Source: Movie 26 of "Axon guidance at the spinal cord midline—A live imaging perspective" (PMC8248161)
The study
The authors culture intact spinal cords from chicken embryos and film axons of dI1 commissural neurons at the ventral midline (the floor plate), an intermediate target.

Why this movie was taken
It is the control for silencing the Wnt receptor Fzd3 in dI1 neurons. Embryos were electroporated on one side with a plasmid that makes dI1 neurons (Math1 enhancer) express membrane-bound EGFP and a control microRNA against luciferase (mi2Luc). EGFP-labelled axons appear black on a pale background. Single panel, thoracic level; rostral is up. The dashed line marks the floor-plate exit site; arrowheads were added by the authors to point out growth cones. The printed clock runs from 0 to 48 h over 193 frames, about 15 min apart. Scale bar 10 µm.

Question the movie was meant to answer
How do growth cones of control-treated dI1 axons behave at the contralateral floor-plate border, and which way do they grow from there?

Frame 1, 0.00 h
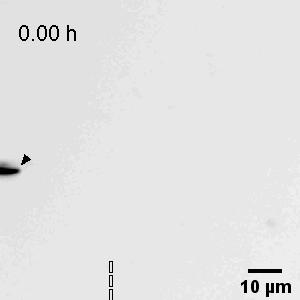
DI1 commissural neurons sit in the dorsal spinal cord and send axons ventrally, across the floor plate, to the opposite side. From other work, floor-plate cells first attract these growth cones through contacts such as axonin-1/contactin-2 with NrCAM. Crossing then makes the growth cones responsive to repellents such as Slits, which drive them out, and to guidance along the body axis: in chick, a Shh gradient pushes them away from caudal levels while Wnts, acting through Fzd3, draw them rostrally. The exit site is therefore a decision point, where a growth cone must stop going straight and choose a direction. Here dI1 neurons carry membrane EGFP and a microRNA against luciferase, which they lack, so Fzd3 should be intact and the movie sets the normal behaviour against which Fzd3 silencing is judged.

At the start, one labelled growth cone is still inside the floor plate, heading straight for the contralateral border with its tip about 27 µm short of the exit site. It is slim and tapered with no resolvable filopodia, a shape usually associated with advance rather than exploration, though a single frame cannot show movement. No labelled axon lies at or beyond the border, so this one is probably an early arrival in this field.

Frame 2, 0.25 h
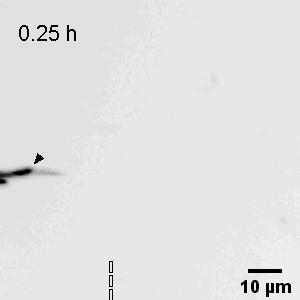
The growth cone is advancing through the floor plate towards its exit. Its strongly EGFP-labelled front moved about 3.5 µm in 15 min, roughly 14 µm/h, with only a slight rostral tilt, so it has not yet chosen a direction along the body axis. A thinner axon shaft now shows behind the swollen growth cone.

A faint process reaches about 9 µm beyond the marked front, to within about 14 µm of the exit site. It may be a thin leading protrusion, which actin assembly would extend to sample floor-plate surfaces before the growth cone follows. A dimmer axon running ahead is also possible, though it would have had to grow unusually fast or come into focus since the last frame.

A second labelled tip has appeared just caudal to the first, about 7 µm behind it, probably another growth cone on a similar path. The two could share a substrate or touch, but this frame shows no clear contact.

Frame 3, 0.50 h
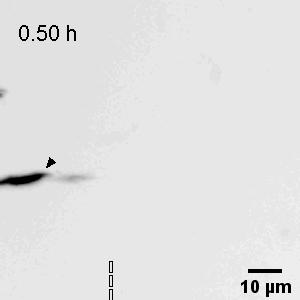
The marked growth cone keeps advancing at a similar or slightly faster pace, and nothing yet suggests that it is slowing for the exit decision. Its front moved about 4 to 5 µm in 15 min and is now about 19 µm from the exit site, still tilted only slightly rostrally.

The faint signal ahead is now a separate spindle with a paler gap behind it, its tip about 5 µm short of the border. That weakens my protrusion reading: it is more likely a dimmer growth cone, perhaps at another depth. Its front gained roughly 9 µm, faster than the marked one, though focus could exaggerate this.

The caudal neighbour is no longer distinct and the marked profile is thicker, so the two may have come side by side, perhaps through adhesion, or the neighbour may have left focus. About 26 µm rostrally, a small forked tip has entered, either one growth cone with two protrusions or two axons together.

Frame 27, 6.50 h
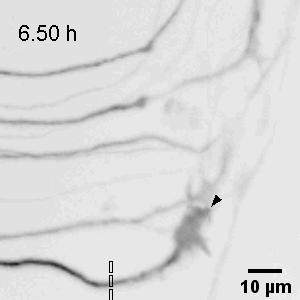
Growth cones are now making the exit decision, and every clearly resolved turn is rostral. The first marked growth cone slowed inside the floor plate: at 1 h its dense front dropped back about 8 µm, probably a brief retraction, although its close neighbour taking the lead could look the same. It then crossed, spread into a broad, filopodia-rich form about 20 µm beyond the border by 2.5 h and had turned rostrally by 3.25 h. Such enlargement probably increases the surface available for sampling cues, and the uniform choice fits intact Wnt–Fzd3 and Shh signalling, though the movie shows neither. Turning points vary from about 5 µm past the exit line, in a more rostral axon at 1.5 h, to over 40 µm, so the border does not by itself set the turn.

The newest marked axon forked at 5 h, about 12 µm inside the border. Its rostral arm shrank away between 5.5 and 6 h, while the caudally curving arm crossed and carries a large growth cone facing rostrally. The split was thus transient and the caudal detour corrected. The dim spindle was indeed a separate axon: it crossed ahead and stretched thin rostral and caudal processes.

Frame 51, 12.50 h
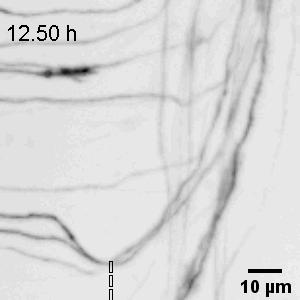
Once the exit decision is made, growth cones switch from exploring to fast rostral extension, and later axons use the paths of earlier ones. The large growth cone slimmed and advanced roughly 40–50 µm rostrally within an hour, well above its pace inside the floor plate; slow tissue drift of about 2 µm/h cannot explain this.

A second, strongly labelled growth cone approached at about 15–20 µm/h, reached the same exit point around 9.5 h, and by 10.5 h was turning rostrally along the first axon. It stayed compact rather than spreading widely, as expected if the pioneer's membrane offered a ready substrate, probably through adhesion molecules such as L1/NgCAM.

Further growth cones enter from caudal levels, all clearly resolved ones heading rostrally. They have built longitudinal tracts at several distances from the border, including a thick bundle, so rostral growth extends beyond the turn itself. Another growth cone now nears the exit line.

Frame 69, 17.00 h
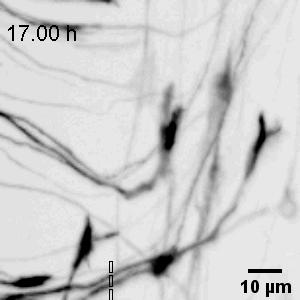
Growth cones here correct a misdirected start instead of committing to it. A strongly labelled one followed earlier axons, swelled and nearly stalled about 10 µm short of the exit site (14–14.75 h), then crossed and pointed caudally at 15.5 h. By 15.75 h it already had protrusions both ways, by 16.25 h it had flattened, and by 16.75 h its front pointed rostrally, leaving a kinked shaft. The caudal excursion ran along a longitudinal axon laid down an hour earlier, so adhesion probably misled it briefly before rostral cues prevailed.

A second growth cone crossed near the caudal edge, spread over 30 µm beyond the border, then turned and advanced about 34 µm rostrally in 45 min. Others follow, one already beyond the border on the same path. Another faces rostrally while still inside the floor plate, with a side process reaching the exit line; whether it will cross is open.

Tissue now drifts rostrally at about 5 µm/h, for a while faster within the floor plate, so the slanting of its axons is not steering.

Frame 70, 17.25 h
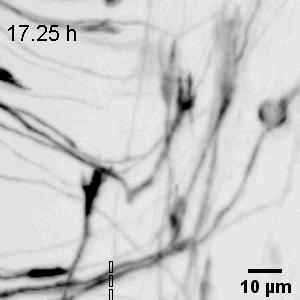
Contact with other axons is probably now helping to steer a growth cone that turned too early. Still inside the floor plate, it moved about 14 µm rostrally in 15 min, only 2–4 µm of which is tissue drift. It lost its side process to the exit line and met axons on their way across. Dense membrane signal now spreads along them towards the exit, probably a leading protrusion using them as a substrate, though it has not crossed.

Beyond the border, the compact follower left the shared path: a smaller, dimmer rostral-facing growth cone now stands near its last position, most likely the same one after turning. The corrected growth cone advanced about 10 µm with slender rostral filopodia, its kinked shaft still marking the detour.

The far growth cone's axon now carries a hollow, 8-µm swelling, with a process continuing rostrally and away from the midline. Membrane EGFP may outline a transient vacuole or a growth cone wrapped around an unlabelled cell.

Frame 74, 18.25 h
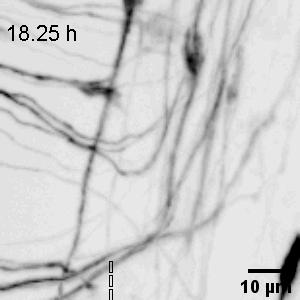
The growth cone that turned too early did not use the crossing axons as its way out, so my steering reading looks wrong: it ran straight across them, gaining about 18 µm rostrally per 15 min. Its oblique path carried it over the projected exit line, so it turned before leaving rather than after. A side process pointing away from the midline at 17.75 h was gone by 18 h.

Its shaft now lies across the route of later axons. The caudal growth cone reached it, swelled and slowed, then emerged as a small, caudally tilted tip about 6 µm short of the exit. Another, accelerating to about 35 µm/h, has just met it at the border and spread. Contact probably makes both pause, though the border itself could do so.

The follower's rostral turn is confirmed: it enlarged and advanced about 50 µm in the hour. The corrected axon's sharp kink rounded into a smooth bend, probably under tension from its advancing growth cone. The hollow swelling vanished within 15 min, so it was transient.

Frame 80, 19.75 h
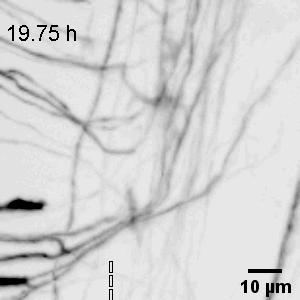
Growth cones slow and explore after crossing the border, and an existing axon in their path does not reliably hold them up. The one that had spread against the early turner's shaft crossed it by 18.5 h, dipped caudally, then broadened with protrusions in both directions. It has now reached the longitudinal tract, leaving a kinked, looping shaft, and its strongest signal points rostrally along the tract; probably another correction, though the turn is unfinished.

A new caudal growth cone advanced about 18 µm in 15 min and passed the same shaft without stopping. This weakens my idea that contact causes the pause. It nearly halted about 6 µm beyond the border and now extends protrusions of 6–9 µm both rostrally and caudally, probably comparing cues before choosing.

The earlier, caudally tilted tip is no longer resolved; it may have withdrawn or left focus. Two strongly labelled, compact growth cones now approach, 20–25 µm short of the exit, while the follower continued rostrally out of view.

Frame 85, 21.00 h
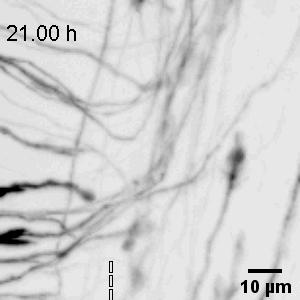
Growth cones resolve their mixed choices at the border, and visible ones again end up heading rostrally. The one that had been extending protrusions both ways had turned rostrally by 20 h and joined the longitudinal tract by 20.5 h. The looping axon pulled straight within 15 min, probably under tension, which supports its correction.

The two bright arrivals differ. The caudal one merged with the crossing axons, covered about 30 µm in an hour, then spread and dimmed just beyond the border; it now shows parts both rostrally and caudally and is undecided. The other, with no labelled axon alongside it, slowed from about 15 to 10 µm/h near the early turner's shaft, crossed it, and tilts slightly caudally about 5 µm short of the exit. Axon contact may speed crossing, though unlabelled axons are invisible.

About 35 µm lateral to the border, a post-turn growth cone advanced about 37 µm rostrally in 45 min (roughly 4 µm from drift), so fast rostral extension needs no visible labelled tract.

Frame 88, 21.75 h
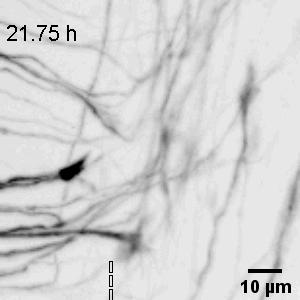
Followers grow quickly along earlier axons, then slow and sample both directions once across. A strongly labelled growth cone in the caudal bundle covered about 27 µm in 30 min, slowed, and now spreads 7–9 µm beyond the border with protrusions rostrally and caudally. Its undecided predecessor has probably joined the tract, where a dense rostral-moving front trails a caudal process, though overlapping axons make this tentative.

The growth cone that tilted caudally faded and stalled about 3 µm short of the exit. A brighter one, apparently following its axon since two strands now lie behind it, crossed the early turner's shaft at about 33 µm/h and points obliquely rostral, about 7 µm short. Followers therefore need not copy the leader's direction.

The lateral growth cone advanced about 11 µm, paused for 15 min where it met an oblique axon, then moved on. That contact probably held it briefly, perhaps through adhesion. A dimmer growth cone follows it rostrally at up to 50 µm/h.

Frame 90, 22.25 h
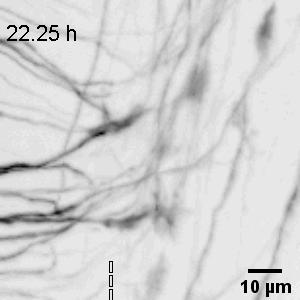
The bright follower has chosen a direction while still leaving the floor plate, and its leader has not. The follower pulled away from the stalled axon, which now curves caudally and still ends about 5 µm short of the exit. The follower's front advanced about 20 µm rostrally and outward in 30 min, up to 4 µm of it floor-plate drift, and is now about 10 µm past the border. It met the tip of a caudally slanting axon there, then stretched and dimmed, perhaps sampling that membrane, though the two growth cones may overlap.

The caudal growth cone is slower: it moved about 8 µm outward and remains undecided, with protrusions rostrally and caudally. A second growth cone has emerged close behind it on the same bundle.

The dense front in the tract probably gained about 19 µm rostrally, strengthening the reading of a completed turn. Past its contact, the lateral growth cone resumed at about 35 µm/h, so that pause was brief. A dim, elongated growth cone now appears at the caudal edge beyond the border.

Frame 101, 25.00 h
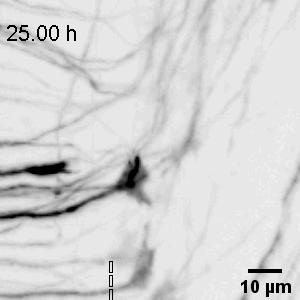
The undecided growth cones have resolved their choice, and all those I can follow went rostrally. The bright follower turned and gained about 20 µm in 30 min. By 23.25 h the caudal pair was running rostrally in tandem at roughly 30–60 µm/h, about 10–25 µm apart, before leaving view, so protrusions both ways were sampling, not lasting branches. The stalled leader never crossed; its caudal curve has straightened and its resolved end has pulled back, probably a partial retraction.

A new wave now reaches the border. One very strongly labelled growth cone advanced about 30 µm in 30 min along earlier axons, slowed by about half, and has spread 7–10 µm beyond the exit, its densest part rostral and a weaker protrusion caudal. A compact one is meeting the early turner's shaft about 13 µm short. Near the caudal edge, another has crossed and extends a thin rostral process, probably beginning its turn. Fast approach, then pausing and spreading, thus recurs beside axons that have already turned, so each growth cone probably reads the exit cues itself.

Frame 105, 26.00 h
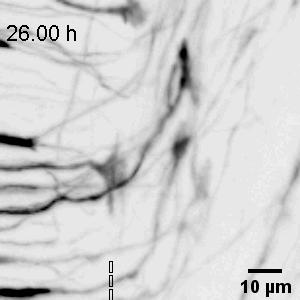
Growth cones again pass from sampling at the border to committed rostral growth. The strongly labelled one pulled its signal into a compact rostral front by 25.25 h, lost its caudal protrusion by 25.5 h and gained about 34 µm rostrally in the hour. It fanned into several parallel fingers, perhaps testing neighbouring axons in the tract, before slimming. The caudal-edge growth cone's turn is confirmed, and a dimmer, more lateral one also runs rostrally.

The compact growth cone passed the early turner's shaft at about 20 µm/h without pausing, then slowed to about 10–15 µm/h and flattened across the exit line, with thin protrusions spanning roughly 24 µm rostrocaudally. Slowing thus fits the border better than that contact. Its caudal process overlies the previous axon, so it may be sampling that membrane.

Rostrally, another growth cone has crossed and spread. Fresh ones enter along earlier axons, one apparently beside the stalled leader's.

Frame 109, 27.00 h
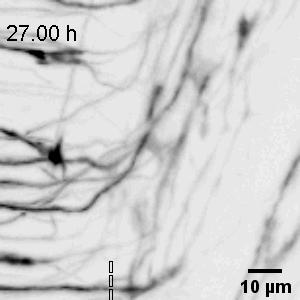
Growth cones again turn rostrally after sampling, but one is now held up before the border. The flattened growth cone lost its caudal process by 26.25 h, condensed against the previous axon and turned along it; its likely front now lies about 25 µm farther rostrally. At the caudal edge, a strongly labelled growth cone crossed at about 40 µm/h, fanned out just past the exit by 26.75 h, and within 15 min sent a thin process obliquely rostral.

A third very bright growth cone slowed from about 14 to 4 µm/h at the early turner's shaft, some 14 µm short of the exit, with protrusions both ways along it. My earlier conclusion that slowing fits the border better is thus too general: contact probably delays some growth cones.

The tract axon's sharp bend moved caudally and outward between straight segments, suggesting tension against a shifting attachment. In the lateral tract, a dim growth cone probably overtook its neighbour (roughly 45 versus 20 µm/h), so rostral speed varies individually.

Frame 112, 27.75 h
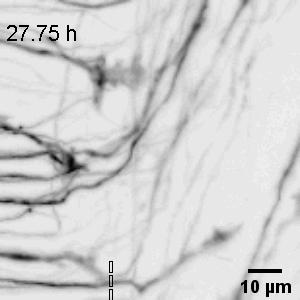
Growth cones keep pausing and spreading at the exit, but contact with the early turner's shaft only delays them. The very bright one first stretched caudally along that shaft, then bowed around it by 27.5 h. It has now emerged about 4 µm beyond with a pointed outward process some 8 µm short of the exit, probably after new outward adhesions outweighed its hold on the axon.

The rostral growth cone stopped about 4 µm short of the border and fanned out by 27.5 h. It keeps a caudal process while a faint, broad veil reaches about 10 µm beyond, probably sampling, though a second growth cone could contribute. A caudal arrival ran at about 35 µm/h, then slowed as a thin process bent caudally towards the neighbouring axon.

The caudal-edge growth cone advanced about 21 µm obliquely outward and rostrally, crossing longitudinal axons instead of joining them. The tract axon's sharp bend straightened between 27.25 and 27.5 h, supporting tension and a released attachment.

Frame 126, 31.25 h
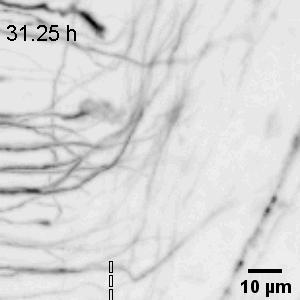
Growth cones can cross existing rostral tracts and still turn farther out, so the nearest tract does not dictate where they settle. The rostral growth cone passed straight through the tract by 29.5 h, then stretched rostrocaudally 40–43 µm past the exit, probably comparing directions. It is no longer distinct there; a faint rostral continuation suggests a turn. The caudal-edge growth cone fanned rostrally at 28.25 h, and by 29 h its axon met the lateral tract, so it bypassed the inner axons but probably joined an outer one. From about 28.75 h that outer axon carried dense swellings, which could be travelling growth cones; by 31.25 h it is a string of small beads, a possible early sign of degeneration.

Freed from the early turner's shaft, the very bright growth cone reached the exit at about 26 µm/h. By 29 h, what is probably its tip curved outward and caudally, then dimmed, leaving its choice unresolved. The caudal arrival spread beyond the border; a rostral-facing front now in the tract may be either one.

Two strongly labelled newcomers differ: one slowed and spread a veil across the exit line, while the other, still compact, tilts caudally just short of it.

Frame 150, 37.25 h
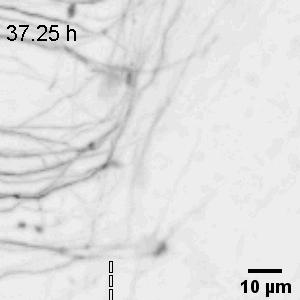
Some axons that have already turned now break up, while new growth cones keep crossing. The far lateral longitudinal axon, already beaded, showed gaps by 33.25 h and was mostly gone an hour later. The kinked axon at the caudal edge also failed: a dense bulb formed on it at the border, had no labelled shaft behind it by 36 h, then slid about 17 µm outward and rostrally along the axon's own course. A severed distal end drawing back fits this better than an advancing growth cone.

The early turner's shaft probably follows: a swelling near its bend inside the floor plate barely moved for hours, then beaded and separated into two spots by 37.25 h, while most of its rostral shaft disappeared. This resembles axon degeneration. The cause is unknown: injury, culture or imaging stress, or pruning. Neighbouring axons stay continuous, so general collapse or focus loss alone is unlikely.

A caudal-edge growth cone fanned out at the border by 33.25 h, with rostral-pointing processes an hour later; a broad successor crossed by 36 h and is undecided about 12 µm beyond. Rostrally, the veiled newcomer probably joined the tract by 32.25 h. The caudally tilted one crossed it obliquely outward and slightly caudally, then faded about 20 µm past the exit, its direction unresolved. Another growth cone now spreads at the rostral border.

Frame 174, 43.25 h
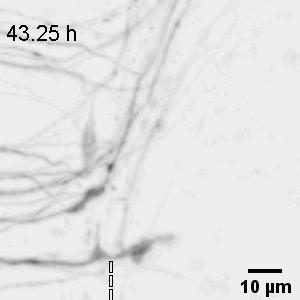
Growth cones still slow, enlarge and sample both directions at the exit late in culture. A very strongly labelled caudal one approached at about 10 µm/h, spread a 13-µm veil across the exit by 42.25 h, then reached about 9 µm caudally at 42.75 h. That caudal fan is gone, and it now sends a process outward and slightly rostrally to about 20 µm beyond, its turn unfinished. Behind it, probably a follower has stopped about 4 µm short with a thin rostral process.

Farther rostrally, another growth cone extended a spike by 42.25 h that has broadened into a 17-µm rostral veil about 7 µm inside the border. It may be a second early turner, or still sampling. In the neighbouring bundle, elongated growth cones queue at the border, advancing only about 5 µm/h.

Breakdown continued. The early turner's two spots vanished by 40.25 h, and the kinked axon's remnant slid farther outward and faded by about 39 h. A rounded bulb in the tract moved about 8 µm caudally (37.25–38.5 h) before fading, perhaps another retracting end. A short process just past the exit rounded into an isolated bulb and faded, probably a lost branch or failed growth cone.

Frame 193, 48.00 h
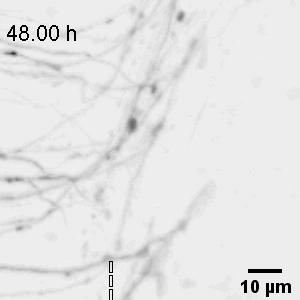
Rostral guidance persists to the end, but degeneration now removes at least one axon that had just turned. The queued growth cones bent rostrally into the tract. At 44.75 h their caudalmost path was a smooth spindle at the turn; it had beaded by 45.25 h, split into spots by 46.5 h and nearly vanished by 48 h. Neighbouring axons stayed continuous, so local shaft breakdown fits better than focus loss. Two rounded bulbs barely move in the tract, perhaps severed remnants.

The veil inside the floor plate slid across the exit line by 43.75 h, and by 44.75 h a slimmer front pointed rostrally within the tract. It was therefore probably sampling before crossing, not a second early turner.

The caudal growth cone hesitated for hours, sending out a rostral spike near 45.25 h that shortened; its blunt front then slimmed and gained about 8 µm obliquely outward and rostrally in the last hour. Its follower probably crossed by 44.25 h, fanned about 8 µm beyond the border with a caudal protrusion, then stayed close behind. Beyond the border, a newcomer from the caudal edge spread by 47.25 h and now extends rostrally to that axon, keeping a caudal process. Control dI1 axons thus sample, then overwhelmingly turn rostrally, as expected with Fzd3 intact.

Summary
DI1 growth cones cross the floor plate, slow and often enlarge near its contralateral border, sample along the body axis, then turn and extend rostrally. From other work, Wnt–Fzd3 attraction and Shh repulsion bias this turn (PMC10617602, PMC5831768); the movie shows neither. The first growth cone approached at about 14 µm/h (0–0.5 h), crossed, spread by 2.5 h and had turned by 3.25 h. By 12.5 h, later axons were following earlier paths, and rostral tracts had formed at several distances from the border. Between 15.5 and 27 h, wave after wave sampled, often with protrusions both ways; many then ran rostrally at roughly 20–60 µm/h. One briefly grew caudally and was corrected by 16.75 h; another stalled before the exit and never crossed (21.75–25 h). Contact with existing axons probably helped, delayed or misled some growth cones but did not dictate direction. One lateral axon was beaded by 31.25 h and breaking up by 33.25 h; others followed, while growth cones kept crossing to the end and some turned rostrally.

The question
Control growth cones slow, often spread and sample at the contralateral border, then overwhelmingly grow rostrally. At 17 h, corrected and newly turned growth cones face rostrally beyond the exit. At 21.75 h, one spreads there with rostral and caudal protrusions; it had turned rostrally by 23.25 h. At 27 and 48 h, axons bend into rostral tracts. The movie answers clearly for direction, but only partly for how consistent the behaviour is: spreading varies, some tips stalled or left focus, and two that angled caudally (one probably curving at 29 h, one crossing obliquely at 32 h) stayed unresolved. It shows one region of one cord, and cannot show that Fzd3 causes the turn without the knockdown movies, in which the authors mark axons that turn caudally.

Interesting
1. One growth cone turned rostrally inside the floor plate and then crossed the projected exit line obliquely (17–18.25 h). Rostral responsiveness may not require exit; in rodents, losing the Fzd3 inhibitor Shisa2 makes axons turn before or during crossing (PMC5779225). The turn is clear, its cause unknown. Test: measure how often this happens, with Fzd3 or Shh-receptor perturbation and reporters of pathway activity.

2. Single axons beaded, fragmented or drew back as a free bulb while neighbours stayed continuous (33–37 h, 45–48 h). This could be degeneration from injury or culture or imaging stress, or pruning. I am fairly sure of the breakdown, not its cause. Test: vary light dose, add calcium and caspase reporters, inhibit SARM1, and compare with fixed cords not imaged.

3. A growth cone followed a longitudinal axon caudally, then reversed within about 1.25 h (15.5–16.75 h). Adhesion may briefly outweigh long-range cues. The correction is clear; the adhesive cause is a guess. Test: block L1/NgCAM or ablate the contacted axon, and ask whether caudal detours become rarer, or last longer after Fzd3 silencing.

